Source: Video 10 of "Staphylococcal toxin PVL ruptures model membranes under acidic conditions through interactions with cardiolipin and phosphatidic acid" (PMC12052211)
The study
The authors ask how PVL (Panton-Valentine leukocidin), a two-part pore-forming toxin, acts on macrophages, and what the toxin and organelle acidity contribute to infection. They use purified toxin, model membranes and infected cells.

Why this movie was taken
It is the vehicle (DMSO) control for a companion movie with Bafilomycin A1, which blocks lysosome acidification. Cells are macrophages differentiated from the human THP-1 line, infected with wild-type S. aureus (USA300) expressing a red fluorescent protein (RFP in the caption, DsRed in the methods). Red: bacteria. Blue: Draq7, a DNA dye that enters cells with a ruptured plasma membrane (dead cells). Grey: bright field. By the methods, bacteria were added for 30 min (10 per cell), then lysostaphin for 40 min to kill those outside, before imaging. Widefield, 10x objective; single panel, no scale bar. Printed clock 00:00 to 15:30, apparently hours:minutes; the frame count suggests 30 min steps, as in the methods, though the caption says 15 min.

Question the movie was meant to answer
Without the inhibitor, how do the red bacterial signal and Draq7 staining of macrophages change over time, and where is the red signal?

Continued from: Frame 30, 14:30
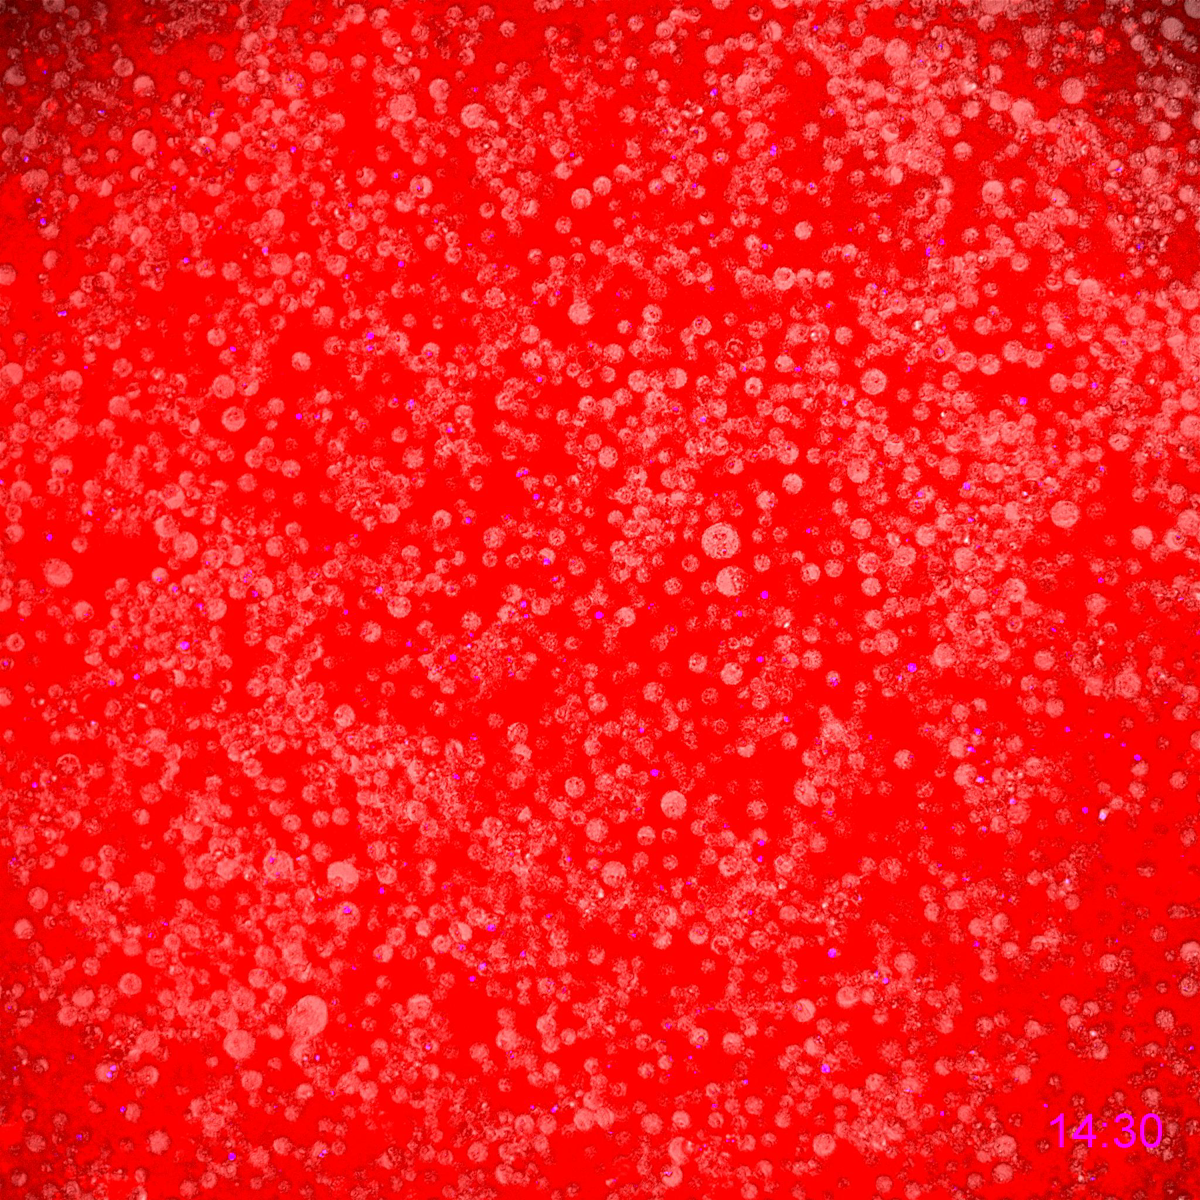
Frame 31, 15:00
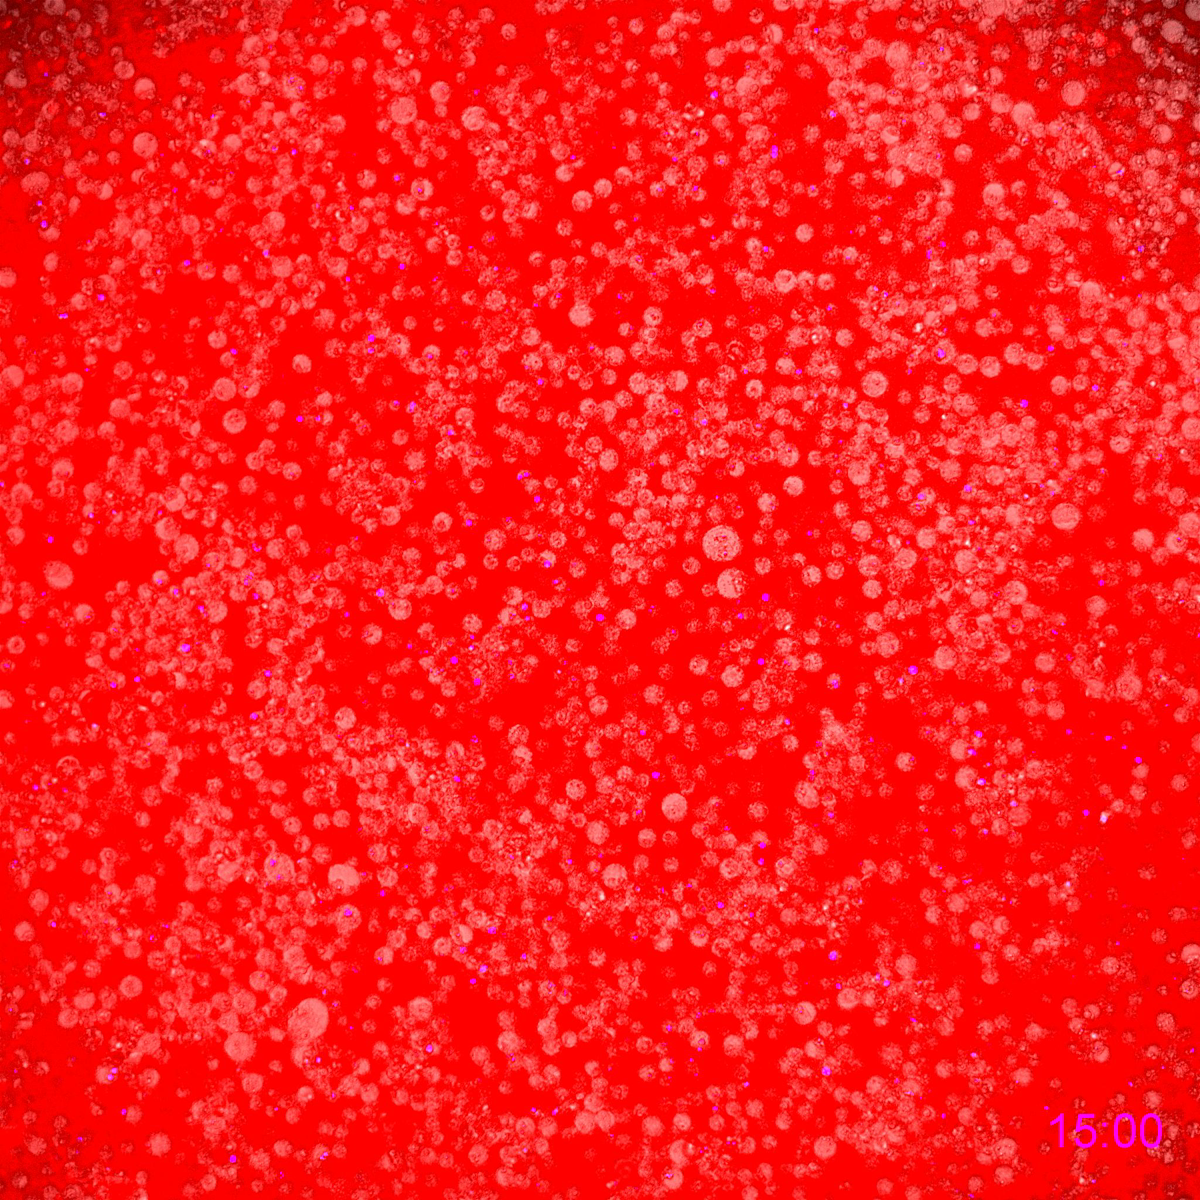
The infected culture stays at its plateau, with no visible change of state in USA300 or the dead macrophages. RFP rises in every dim corner, more than recovering the loss of the last half hour, and the specks of Draq7 that had dimmed partly recover too. The rise is smooth, has no spreading front of bacterial grains and brings no further darkening of the bright field, so an optical or display change explains it better than renewed growth. Late DsRed maturation cannot be excluded as a slower contribution.

The macrophage discs, small and large, keep their sizes and neighbours, as expected of lysed remnants. Nearly all Draq7 specks hold their places relative to them, including close pairs in the lawn. About ten bright specks are new, including one near the left edge and two beside a crowd of discs left of centre; some are about as large as the nuclei stained early in the infection. They could be DNA newly exposed in remnants, or stained debris that settled or moved into focus; one frame cannot decide. Such a trickle is not a new wave of rupture, and with Draq7 already undercounting, it says little about how many macrophages have died.

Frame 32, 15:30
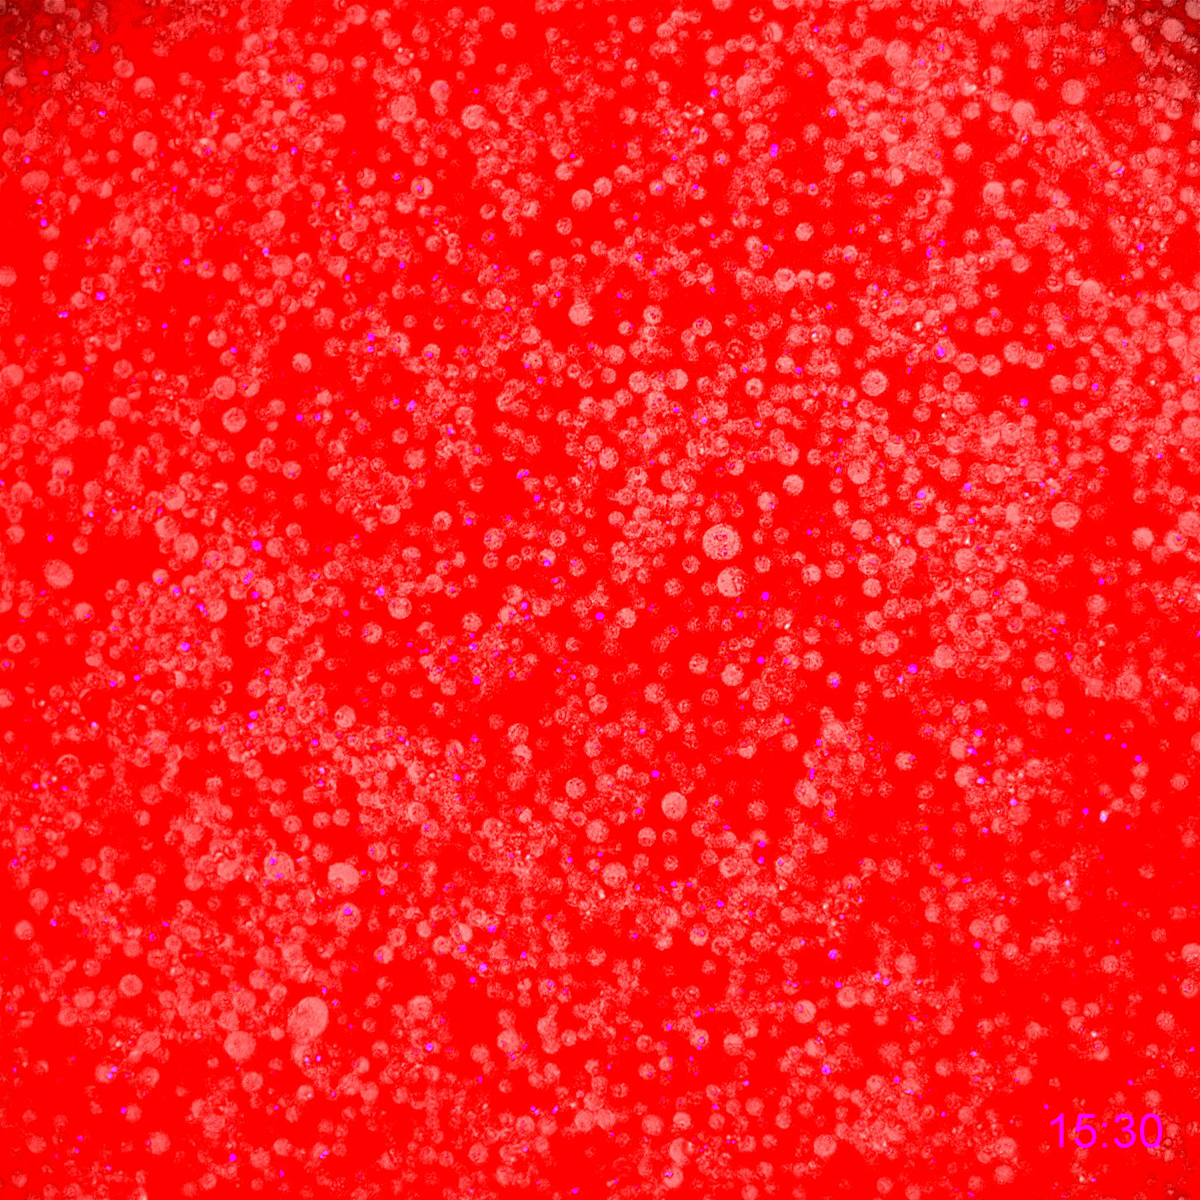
The infected culture stays at its plateau, a USA300 lawn around lysed macrophages. RFP rises again in all the dim corners, leaving only small dark patches. Most persisting Draq7 specks brighten in the same step, by about a quarter, and the bright field does not darken. Smooth gains shared by two unrelated signals, without an advancing front, fit an optical or display change better than lawn thickening, although late DsRed maturation may add to RFP.

The macrophage discs keep their sizes and neighbours. Because the brightening is general, a speck that was faint at 15:00 and is bright now, such as one among crowded discs left of centre, need not mean new DNA exposure. About ten bright specks do appear where none was detectable, and those that appeared at 15:00, including the ones near the left edge, persist, so drifting debris is less likely there. Remnants may still be exposing DNA locally, but no wave of whole nuclei appears.

Overall, without the inhibitor, RFP moved from host-associated spots to a mostly extracellular lawn by about 06:00, while Draq7 labelled deaths up to about 05:00, then undercounted them. The movie does not show whether PVL or acidity drove the killing; that needs the Bafilomycin companion and toxin-deficient bacteria.

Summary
Macrophages engulf USA300 into phagosomes that should acidify under DMSO, but some bacteria evidently survive and turn their hosts into growth sites. At 00:00, RFP forms compact spots in or against scattered cells, and Draq7 marks about 40 nuclei. By 02:00, RFP fills some rounded hosts, a few of these rupture, and bacteria grow out from corpses. By 04:00, mostly extracellular microcolonies cover about 16% of the field and over 300 nuclei have taken up Draq7, many at colony edges but some far away. At 04:30–05:00 staining peaks culture-wide, at about 550 nuclei. By 06:00, bacteria cover about half the field and most flat cells are swollen, grainy discs; the remaining patches follow by about 07:30, when macrophage outlines stop changing. Draq7 meanwhile fades to small specks, although lysed cells are unlikely to recover. The lawn darkens in bright field until about 11:00 and then holds to the end at 16:00. RFP nears saturation by about 09:00 and creeps up later where the display is not saturated, through DsRed maturation, optical change or both. Short late swings in RFP occur together with Draq7, so they are probably not biological; about ten new Draq7 specks appear in a typical half hour.

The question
The movie answers this partly. RFP expands from host-associated spots (00:00) to filled hosts and outgrowth (02:00), extracellular microcolonies (04:00), a patchy lawn (06:00) and near-saturation (about 09:00 onward). Draq7 rises in whole nuclei to 04:30–05:00, then dwindles to small specks by 06:00–07:30; that decline is not recovery. The location of RFP is clear at the level of cells versus gaps, but 10x widefield cannot separate phagosome, cytosol and surface. Saturation hides late growth, and RFP does not prove viability. Set beside this control, the single Bafilomycin movie follows a similar course: RFP covers about 15% of the field at 04:00 and half at 06:00, and Draq7 peaks at 04:30–05:00. Outgrowth may mask an earlier effect of acidity on infected hosts, which one movie each cannot exclude.

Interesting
1. By 04:00 about half of newly stained nuclei have no RFP close by. They are modestly enriched at colony edges, but a quarter are far away, and at 04:30 the enrichment is gone. Diffusible toxins may kill bystanders; undetected bacteria or background death could contribute. Confidence is moderate. In the study's separate single movies, the death wave peaks about an hour later with PVL-deficient than with wild-type bacteria, so PVL may speed killing without being the only cause. Test conditioned medium from wild-type, PVL-deficient and multi-toxin mutants on uninfected macrophages.

2. Only about a third of nuclei stained at 04:30 remain detectable an hour later, near and far from lawns alike, while swollen cell bodies remain. Staining also declines with PVL-deficient bacteria, but persists after purified PVL without bacteria. A diffusible bacterial product such as nuclease fits; dye depletion, DNA leakage or display scaling remain possible. I am confident that Draq7 undercounts late death, less so of the cause. Test nuclease mutants, re-add dye, and count deaths with histone-tagged nuclei and LDH release.

3. Some heavily loaded hosts exclude Draq7 while others rupture by 01:30; about twenty compact loaded hosts are still unstained at 04:00. Bacterial load alone may not set rupture time; compartment integrity or host sensitivity may matter. Other work finds that USA300 replicates inside intact acidic phagolysosomes of mouse macrophages, and that acid exposure promotes this growth (PMC6050959). Confidence is moderate early and low after 05:00, when Draq7 is unreliable. Track single hosts by confocal with pH and membrane-damage reporters, comparing PVL mutants and Bafilomycin.

